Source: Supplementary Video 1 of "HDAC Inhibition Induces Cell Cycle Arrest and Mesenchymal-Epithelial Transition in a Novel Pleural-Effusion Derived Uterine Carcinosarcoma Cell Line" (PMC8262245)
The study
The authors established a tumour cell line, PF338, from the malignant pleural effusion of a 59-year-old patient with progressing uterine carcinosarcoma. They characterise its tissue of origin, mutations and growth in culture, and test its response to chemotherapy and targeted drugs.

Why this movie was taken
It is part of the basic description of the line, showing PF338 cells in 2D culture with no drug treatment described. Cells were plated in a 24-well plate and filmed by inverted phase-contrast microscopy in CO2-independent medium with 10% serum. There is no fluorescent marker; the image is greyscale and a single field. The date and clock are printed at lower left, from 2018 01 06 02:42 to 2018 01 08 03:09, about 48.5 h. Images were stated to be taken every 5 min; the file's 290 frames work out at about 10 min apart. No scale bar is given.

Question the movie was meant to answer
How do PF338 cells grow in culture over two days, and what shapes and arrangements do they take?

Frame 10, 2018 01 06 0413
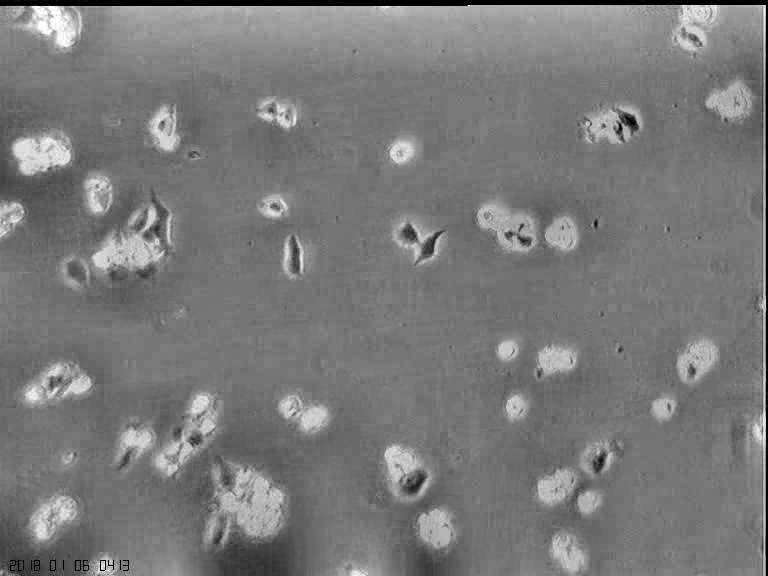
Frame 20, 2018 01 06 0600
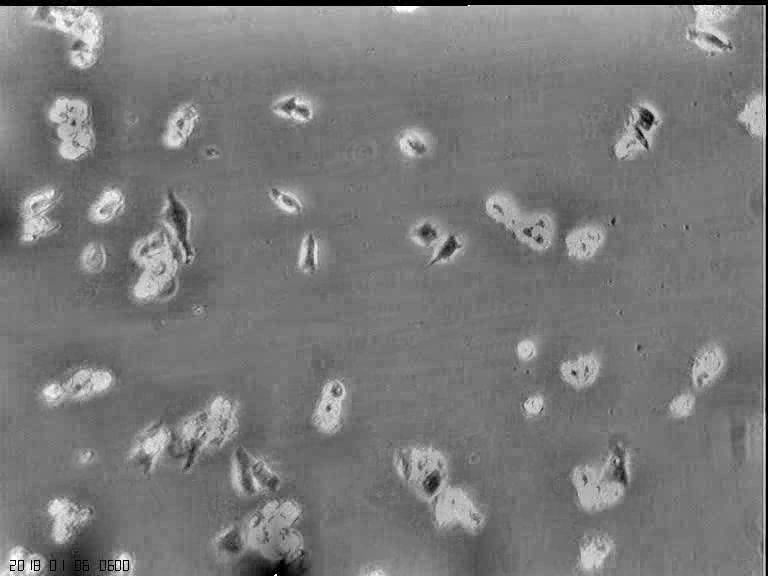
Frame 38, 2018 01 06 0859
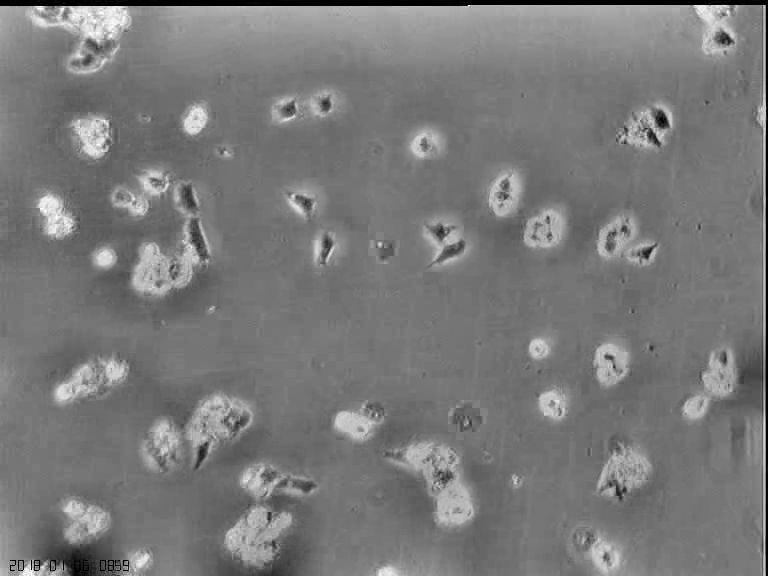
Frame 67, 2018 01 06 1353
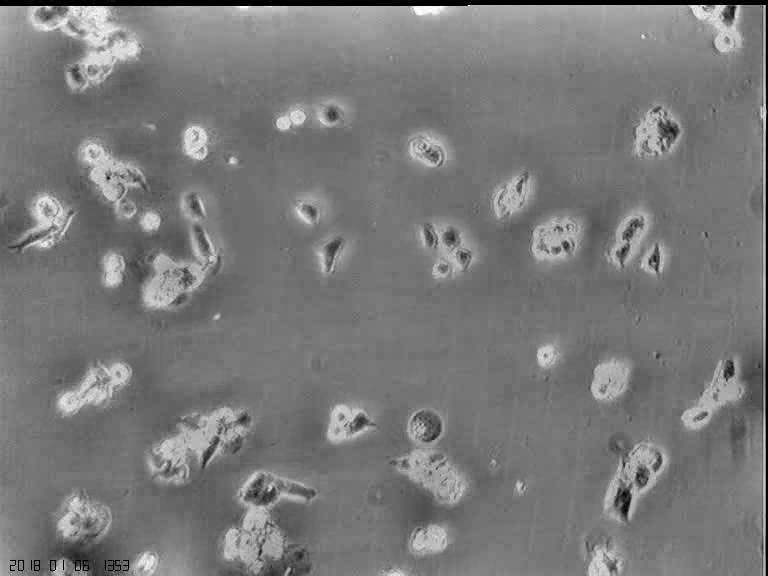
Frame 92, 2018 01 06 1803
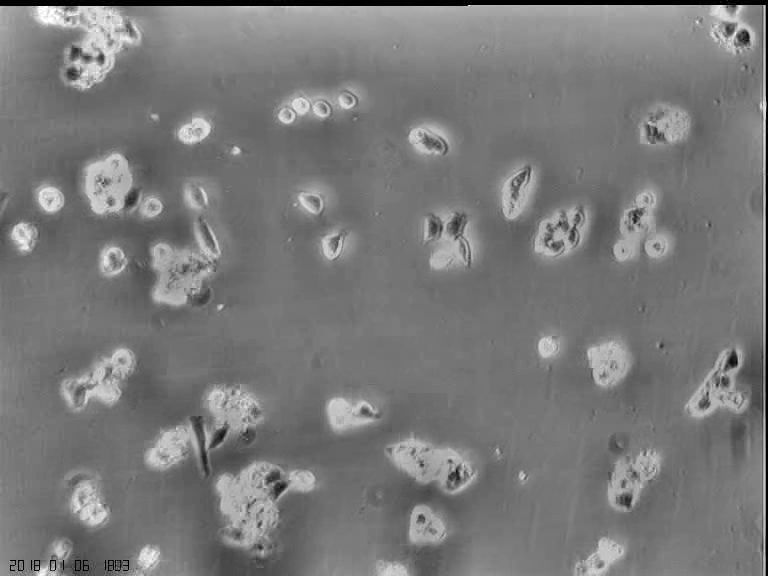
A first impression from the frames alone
One lineage goes 1-2-4-8 in about 23 h, with related cells dividing close together. Seen: the upper cell forms two bodies by about 0413, both divide at about 1343 and 1423, and all four daughters divide between about 0103 and 0217. The intervals are about 10-12 h. Established: many human tumour lines take longer than this between divisions. Inference: the family may have an unusually short G1 with inherited timing, or may be making reductive divisions in which each generation splits stored mass without full regrowth; the four daughters look small and stay mostly rounded for hours. The first division is only probable.

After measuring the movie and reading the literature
One tumour cell makes eight in 23 hours
In an untreated uterine tumour cell line, one isolated cell divided three times at about 11-hour intervals, giving eight descendants in under 23 hours, after which no clear further round of division was seen for a day; of five families timed in two movies, two showed a cycle this fast.

What cannot be tested comes first: the movie has no nuclear marker, G1 reporter or mass measure, and too few families to compare sisters, cousins and strangers. The timing is seen; its cause is not.

The first reader's family is real. One isolated round cell becomes two at about 0333, those two divide at 1343 and 1423, and all four daughters divide between 0103 and 0217 the next morning. The six intervals in this one family average 11.4 h, and one cell yields eight in 22.7 h. The first split is only probable. A refocus falls inside the third round, but two of the four splits begin before it and eight bodies are countable afterwards.

Repeated halving without growth is unlikely. Rounded mothers do not shrink between the second and third rounds, and area per cell is about 620 px at both f61 and f121. But some results point the other way: the second mothers have about 0.6 of the founder's volume, area per cell is lower at f136 and at the eight-cell stage, and later rounded cells are small. Only one third-round mother could be measured, after the refocus, and the focus control failed. Partial loss of size, chiefly in the first cycle, stays open.

A short G1 with inherited timing is untested. Two of the five families timed in both movies are fast: this one and a second in the same field at about 12 h, with one clear and one probable next division. A third in movie 1 takes over 17 h, and neither of two in the second movie repeats the fast cycle before drug. The five were picked for being traceable, so this is not a rate for the line. Within the family the mother with the shorter interval had the slower daughters, against simple mother-to-daughter inheritance.

After the third round the family's area levels off and no clear fourth round appears in 24.9 h, although overlap could hide one or two. This is one family, so a joint stop is a possibility and no more.

The paper gives no division timing or pedigree in the text read and searched, DataSheet1, Fig 2 or Fig 5. The nearest paper opened follows thousands of untreated breast cancer pedigrees with mixed speeds and ancestry-related timing. What is new here is only a fast family in this carcinosarcoma line, whose visible relatives in print have population doubling times of about 18-56 h.

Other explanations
(1) Reductive divisions without full regrowth. For: ratio 0.61 from first to second rounded mother; area per cell about 620 px, then 550 px just before the third round, then about 480 px; later rounded cells small. Against: third-round mother equals second (1 cell measured, after refocus), and 627 vs 618 px per cell at f61 and f121. Area across the refocus is not comparable. Volume halving in every cycle: about 3%. Partial loss, mainly in the first cycle: about 30%, compatible with the best explanation.

(2) Pre-attached doublets. First split: about 8%, because the recorded history is short. Second round: under 2% (spread cell, rounding, two equal bodies).

(3) Refocus artefact making the third round. Two of four splits begin before it and eight bodies persist. About 3%.

(4) Shared environment (plating, medium, temperature) setting the timing. For: two families at 11-12 h in one field. Against: they are about 3 h out of phase, and another cell in the field takes over 17 h. About 25% as a contributor.

(5) Inherited short G1 particular to this family. Not tested. Against: a second family is similar, and the mother-daughter order above is reversed. About 15%.

(6) Chance similarity among relatives. With three sister pairs this cannot be excluded.

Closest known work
Nearest: PMC13624361 (opened at passages): untreated MDA-MB-468 pedigrees, 4,000 founders and 34,152 descendants over 72 h, with three-generation trees, founders that survive without dividing, and ancestry-related timing. Same kind of mixed speed and related timing; different tumour, far larger. What is left as new here is only the particular case: an interval of about 11 h in a family of PF338, a uterine carcinosarcoma line.
PMC12130125 (opened at passages): tabulates uterine carcinosarcoma lines; the doubling times I could see run from about 18 h (TU-ECS-1) to 48-56 h (ESCA), the table being only partly displayed. These are population averages, so a single fast family does not contradict them.
PMC9822260 (opened at passages): interdivision-time correlations in relatives, including human colorectal cancer and neuroblastoma data.
PMC9708068 (opened at passages): in mouse intestinal organoids over 90% of divisions give sisters that both continue or both stop. Resembles the later pause; different tissue.
PMC12974516 (opened at passages): growth variability in mouse leukaemia lineages; method contrast.
Seen in search only, not opened: PMC10359942, PMC6039982.

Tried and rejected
Frame-difference scan for splices: no duplicated frames flagged; the largest changes come late. Threshold diameters were halo-inflated and merged neighbours, so were replaced by circle fits; fits on touching cells at f132-133 and the upper right at f140 were poor and discarded. The focus control in a check tracked the wrong object and is not used, so size across the refocus is uncontrolled. Two low-middle neighbours were first used as slow cells; on rechecking the montage, one turns granular and shrinks as a dying cell would, so they are not counted as slow families. That the fast cycle is unique to this family was rejected.

